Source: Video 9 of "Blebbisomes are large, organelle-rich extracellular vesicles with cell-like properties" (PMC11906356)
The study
The authors study extracellular vesicles, especially very large ones, from normal and cancer cells. They use live and fixed light microscopy, electron microscopy, protein analysis of purified vesicles, and imaging of cells in more natural surroundings.

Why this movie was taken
Most of the imaging was of cells on flat coated glass; this movie looks at a cell in a three-dimensional matrix. It shows a human MV3 melanoma cell embedded in collagen I (rat tail, 4 mg/ml), about 24 h after embedding, with no drug treatment mentioned. Single greyscale panel, axially swept light-sheet microscopy; raw data without denoising or deconvolution. The caption gives the probe as cytoplasmic eGFP, but the methods describe GFP-Tractin (an actin filament marker), so which one is shown is unsure. The green arrow marks the cell; the magenta arrowhead, when present, is the authors' pointer to an object of interest. Field 43 µm × 52 µm; total length 400 s; frame interval not stated; no printed clock.

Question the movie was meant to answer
How do the shape and surface of a melanoma cell in 3D collagen change over several minutes, and does any material separate from it?

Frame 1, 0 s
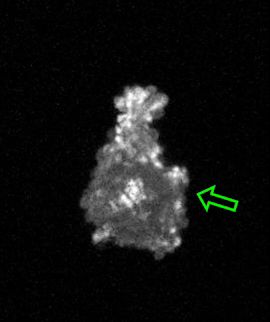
This MV3 melanoma cell, confined in collagen I, is polarised and appears to be blebbing. Its wide body, about 17 µm across, narrows into a neck that ends in a knob of clustered rounded lobes, roughly 2–3 µm each, and smaller bumps stud the flanks and the opposite end. In other blebbing cells, actomyosin contraction raises internal pressure and membrane balloons out where it separates from the cortex (PMC9337749). Expansion typically takes 10–30 s; a new cortex then assembles beneath the membrane and pulls it back, over about 1–2 min in other cells (PMC4632591). A still frame cannot show which lobes here are growing or retracting.

The signal is patchy, strongest in the knob, along the neck, at the corners of the body and in a central cluster. That fits GFP-Tractin on cortical actin better than freely diffusing eGFP, although cell thickness could contribute if this is a projection. The central cluster may be actin on the surface facing us or inside the cell. The collagen is unlabelled, so any fibres gripping the neck are invisible.

Nothing labelled lies free around the cell yet. The movie tests whether this surface merely remodels or whether a piece, perhaps from the lobed end, pinches off as a very large vesicle.

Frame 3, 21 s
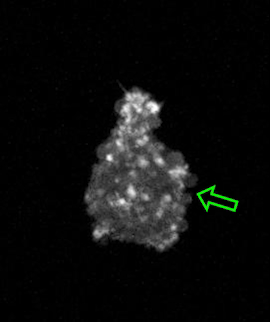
The cell is blebbing actively, and 21 s is enough to rebuild much of its surface. On the shoulder beside the neck, where the outline was notched, a smooth, dim bleb about 2.5 µm wide has swelled out, with a smaller one just below it. Both flank a bright patch that persists from the first frame. Pressure has probably pushed cytoplasm through weakened cortex there, so the new blebs hold little F-actin yet; their thinness would also make them dim.

Meanwhile the knob has drawn in. Its large side lobe has collapsed into a compact bright patch, as expected when a bleb regrows its cortex and myosin pulls it back. A spike at that patch and a fine thread at the tip look like retraction fibres, probably membrane still held by collagen, though filopodia are possible.

The central cluster has thinned to a few bright spots in the same place, while other spots have appeared across the body. Such local turnover suits dynamic cortical actin better than a cytoplasmic filler. Nothing has visibly detached.

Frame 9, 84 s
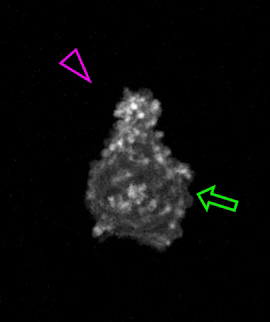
The cell keeps cycling its blebs while its overall shape holds. On the shoulder, both dim blebs were gone by 42 s, leaving an actin-rich ledge. By 63 s another bleb had swelled beneath it, with a thin bright rim around a darker interior, and by 84 s that too had been pulled in. A rim is what a new actin cortex under the membrane would give; soluble eGFP should fill a bleb instead, so this strengthens the case for GFP-Tractin. Repeated blebbing beside one ledge may mean a locally weak cortex, though blebs also come and go elsewhere.

The knob put out dim blebs at 42 s and then tightened, and small bright buds now line the neck, probably retracting blebs. The tip thread was gone by 63 s; a short bump now stands near where it was.

The central cluster has filled out again in place, so this is a lasting actin-rich zone with changing contents.

The authors' pointer has now appeared. From about 5 µm away it aims at the knob flank facing away from the shoulder, an F-actin-bright patch already present at 63 s and still continuous with the knob, so nothing has been shed.

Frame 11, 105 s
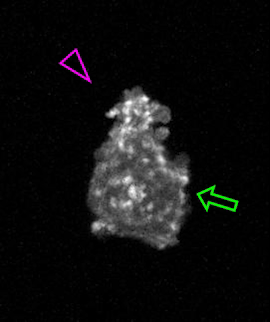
The knob and neck have entered a new round of bleb expansion, and it is asymmetric. On the shoulder-facing side, a compact bright lobe of the knob has given way to a rounded bleb about 2.5 µm wide. Just below, the small neck bud has swelled into a sphere of about 2 µm on a narrow base. I called such neck buds probably retracting; this one was not finished, or its site blebbed again. Both spheres already show a faint rim around a dimmer interior, so cortex is probably re-forming beneath their membrane.

Dim blebs have also replaced bright buds on the opposite flank and risen over the shoulder ledge, again beside actin-rich cortex.

Across the knob, at the flank the authors' pointer aims at, the actin-bright patch has pushed out by about 1.3 µm as a blunt projection. Unlike the blebs it is bright from the start, so it is probably an actin-filled protrusion or a cluster of contracted blebs. It is broadly joined to the knob.

The central actin-rich zone persists in place. The narrow-based sphere could also be a shedding candidate, but it still appears attached.

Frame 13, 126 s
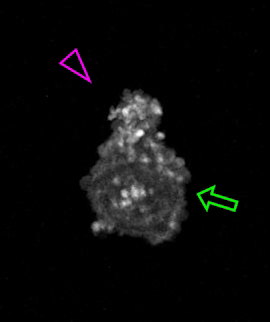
The two rounded blebs on the shoulder-facing side of the knob and neck have retracted within about 20 s, while the body starts a fresh round of blebbing. The knob's bleb has condensed into a compact, F-actin-bright cap, as expected if the re-forming cortex contracted. The neck sphere has shrunk from about 2 µm to a bead of roughly 1.4 µm and brightened. That is a loss of over half its volume, most simply explained by cytoplasm draining back into the cell, so it was probably a retracting bleb rather than a sealed vesicle. Its remaining link to the neck is too faint to judge, so release is still possible.

The blunt projection across the knob behaves differently. It has become lumpier, but its end lies within about 0.3 µm of where it was, so it has not followed the blebs back into the cell. It is still joined to the knob by bright material.

Meanwhile, several dim blebs crowd over the shoulder ledge, filling the notch, and another about 2 µm wide has emerged on the opposite flank, so cortical weakness is not confined to the ledge. The central actin-rich zone has lost outlying spots but keeps its core.

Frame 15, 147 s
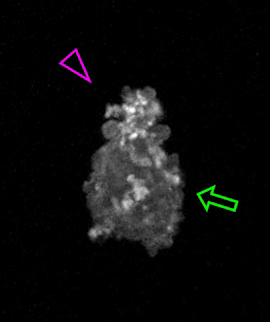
The bleb cycle has swung back to the neck, which now carries two smooth, dim blebs about 3 µm wide, one on each side. Both have filled within about 20 s and have only a faint rim, so they are probably young, with little cortical F-actin. Their fairly even interior could be unbound GFP-Tractin, or eGFP, so these blebs alone do not identify the probe.

The shoulder-facing bleb sits where the bright bead was. If the bead reinflated, its volume rose roughly tenfold, which requires an open connection to the cytoplasm. If it was instead pulled in and a new bleb replaced it, it was still not shed. Either way, release now looks unlikely.

The projection at the authors' pointer has enlarged instead. It is now a lumpy, F-actin-rich arm more than 2 µm across, its end about 0.5 µm farther out, with a dark cleft beneath it. Along its upper part it is still broadly joined to the knob.

Most blebs over the shoulder ledge have retracted, leaving bright actin, and the opposite-flank bleb has shrunk. Fresh dim blebs cap the knob, and a small protrusion has emerged at the rear. The central actin-rich zone has merged into a more continuous patch.

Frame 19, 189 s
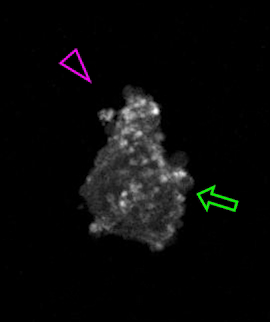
The knob now gives the strongest sign so far that material may be separating. The blunt projection on its pointer-facing side was broadly joined at 147 s and still linked by bright material at 168 s. By 189 s its end has become a lumpy, F-actin-rich cluster about 2.5 µm wide, displaced outward by roughly 1 µm. A dark notch now undercuts it, and only a narrow contact, about as dim as a young bleb, remains with the knob. Its base has thinned sharply, perhaps by cortical contraction or by a hold on collagen as the knob drew in, but the frames cannot tell a remaining tether from a severed end that still touches. Its lumpiness suggests clustered small blebs rather than one smooth bleb.

Elsewhere, ordinary bleb cycling continues. The shoulder-facing neck bleb condensed into a bright bead by 168 s, then largely sank back, so bright beads need not be shed. The shoulder ledge contracted brightly, and dim blebs then swelled on either side of it. The rear protrusion has shortened, and the central actin-rich zone has fragmented and dimmed relative to the rest of the cell.

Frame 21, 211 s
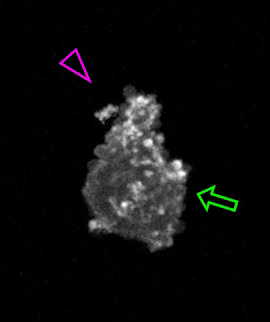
The displaced cluster beside the knob has persisted for another 20 s and changed shape instead of being pulled back. It has stretched from a lumpy clump about 2.5 µm wide into an oblique strip roughly 4 µm by 1.7 µm, still bright, and its outer end lies about 0.5 µm farther out. A sealed fragment could turn or be drawn along collagen, but tension from a remaining tether would also stretch it. Dim blebs from the knob now swell toward its inner end, narrowing the gap, so contact or overlap hides whether it has been released.

Elsewhere, the shoulder completes a retraction: the dim blebs flanking the ledge have given way to F-actin-bright beads, with only a small dim bleb outside. A new bleb about 2 µm wide, with a faint rim, has risen on the opposite flank below the neck. Within the knob, a bright ring around a darker interior suggests a bleb facing us, with cortex re-forming. The central actin-rich zone remains in place.

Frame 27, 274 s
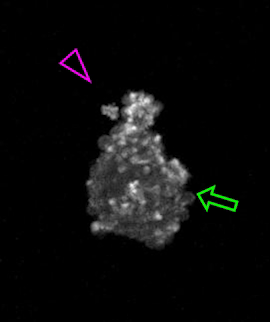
The cell still has not taken back the F-actin-bright cluster beside the knob, about 85 s after it was displaced. Over this interval the cluster swung from an oblique strip to upright at 232 s, then lay crosswise, and compacted to about 3 µm across. At 232 and 253 s it rested against the knob's dim edge; only now does a dark line a few tenths of a micrometre wide run between them. Such turning in place favours a freed or thinly tethered fragment, perhaps lodged in collagen, over a stiff protrusion held in line by a broad base. The gap is close to what the imaging can resolve, so a fine tether could persist.

By contrast, the attached blebs keep cycling. Over the shoulder ledge, a thin-rimmed bleb about 3 µm wide was present at 253 s and gone by 274 s, leaving bright actin. Below the neck on the opposite flank, one bleb gained a rim, collapsed, and was replaced by another at nearly the same site, so weak cortex there may recur too. The central actin-rich zone persists.

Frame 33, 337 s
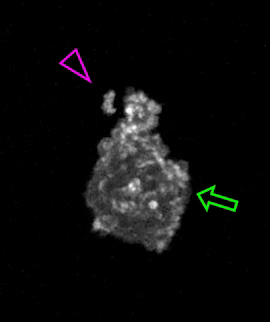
The fragment beside the knob now looks separate from the cell. By 295 s it had moved about 2 µm along the knob toward the tip, and a dim, young bleb from the knob reached its edge. By 316 s that bleb had retracted while the fragment sat about 2.5 µm from its 274 s position, across a dark gap of nearly 2 µm with no visible link, the first clear separation. The bleb may have nudged it, but not held it there. By 337 s the fragment had come partway back, leaving a gap of about 1 µm. Elastic collagen could cause this recoil, as could a tether too thin to see.

About 150 s after displacement the fragment is still F-actin-bright and has not shrunk; it is now bent and over 4 µm long. Its lobed outline differs at each time point, so either it turns or its own cortex is still remodelling.

The attached blebs still cycle: a bleb of over 2 µm across the knob gave way to bright lobes within about 20 s, and a rimmed bleb occupies the recurrent opposite-flank site. The central actin-rich zone persists, as does a short bar near the neck base, probably an actin bundle or membrane fold.

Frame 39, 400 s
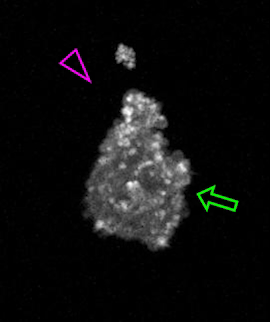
The fragment has moved well clear of the cell, so it is very probably a released vesicle or cluster several micrometres across. It went from beside the knob to beyond its tip, a net 8 µm or so, in steps of about 3–4 µm per 21 s that changed direction, and now sits about 3 µm off with no visible link. Simple recoil or a short tether would not carry it this way. At 358 s a dim bleb over 3 µm wide filled the site the fragment had left, so bleb pressure may have started the move. By 379 s the bleb was an F-actin-bright cap, so it cannot explain the later steps; fluid flow, collagen movement or the fragment's own contractility could.

The fragment looked compact and bright at 358 s, about 3 µm by 2 µm, then spread into a lumpy, granular piece between 4 and 5 µm long. Its projected area roughly doubled while its average brightness fell. A flattened piece turning would explain this, but its changing lobes could also be small blebs powered by its own actomyosin.

The cell keeps its shape and still blebs. Its central actin-rich zone has become less distinct, breaking into scattered spots.

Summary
This MV3 cell is an amoeboid-like blebbing cell in collagen. Pressure, in other blebbing cells generated by actomyosin (PMC9337749), probably drives membrane off weak cortex as dim blebs. Actin then re-forms beneath the membrane, giving a rim, and the bleb contracts to a bright bead. Individual blebs of about 2–3 µm mostly came and went within 20–40 s throughout. They were most conspicuous at the knob, neck and shoulder, but the outline changed almost as much along the flanks and only somewhat less at the rear, while the wide body and narrow neck kept their overall shape. The rims and bright contracted beads fit GFP-Tractin better than soluble eGFP.

One structure escaped this cycle. An F-actin-bright patch on the knob flank, where the authors' pointer aims, pushed out as a blunt projection by 105 s, enlarged while still broadly joined at 147 s, and by 189 s had become a lumpy cluster held by at most a narrow, dim contact. It turned beside the knob until 274 s, touching it at times, stood clear by 316 s, came partway back by 337 s, then travelled past the tip. By 400 s it lay about 3 µm away, between 4 and 5 µm long. Neither the cause of severing nor what moved it was visible.

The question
The surface part is answered clearly: the surface remodels within tens of seconds while overall shape holds (compare 0, 105, 147, 274 and 400 s). Material also separates, very probably as one large fragment. The 147 s frame shows it joined to the knob, 316 s shows the first clear gap, and 400 s shows it well clear with no visible link. A very thin, dim tether cannot be excluded, and the movie does not show whether the membrane is sealed, or whether this is one vesicle or a cluster. How it detached is answered only partly. The bright link was lost between 168 and 189 s, but final severing could have come at any point up to 316 s, and time points about 21 s apart do not resolve it. One event cannot give a shedding rate.

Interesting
The fragment came from a bright, persistent projection, whereas the smooth dim blebs I could follow were retracted. Release may need an actin-rich, constricted or collagen-held base. Confidence is moderate, from one event. Faster imaging with separate membrane, myosin and collagen labels, with and without a myosin inhibitor, would test it.

The fragment stayed lumpy, changed outline and moved in steps of about 3–4 µm per 21 s that changed direction. Very large vesicles described as blebbisomes, on average about 10 µm and so larger than this one, keep blebbing and moving after release (PMC12540046). This piece may likewise keep working actomyosin, or flow and collagen may move and turn it. Confidence in activity is low. Tracer beads and labelled fibres would reveal passive drift; inhibiting myosin after release would test for its own contractility.

Blebs recurred beside the lasting actin-rich shoulder ledge and below the neck on the opposite flank. These may be weak spots in membrane–cortex attachment, or inward-curved places, where membrane detaches more readily in other cells (PMC9337749). Because blebbing was widespread, confidence is low that these sites are special. Mapping ezrin, curvature and collagen contacts against bleb sites, then strengthening attachment with active ezrin, would test this.

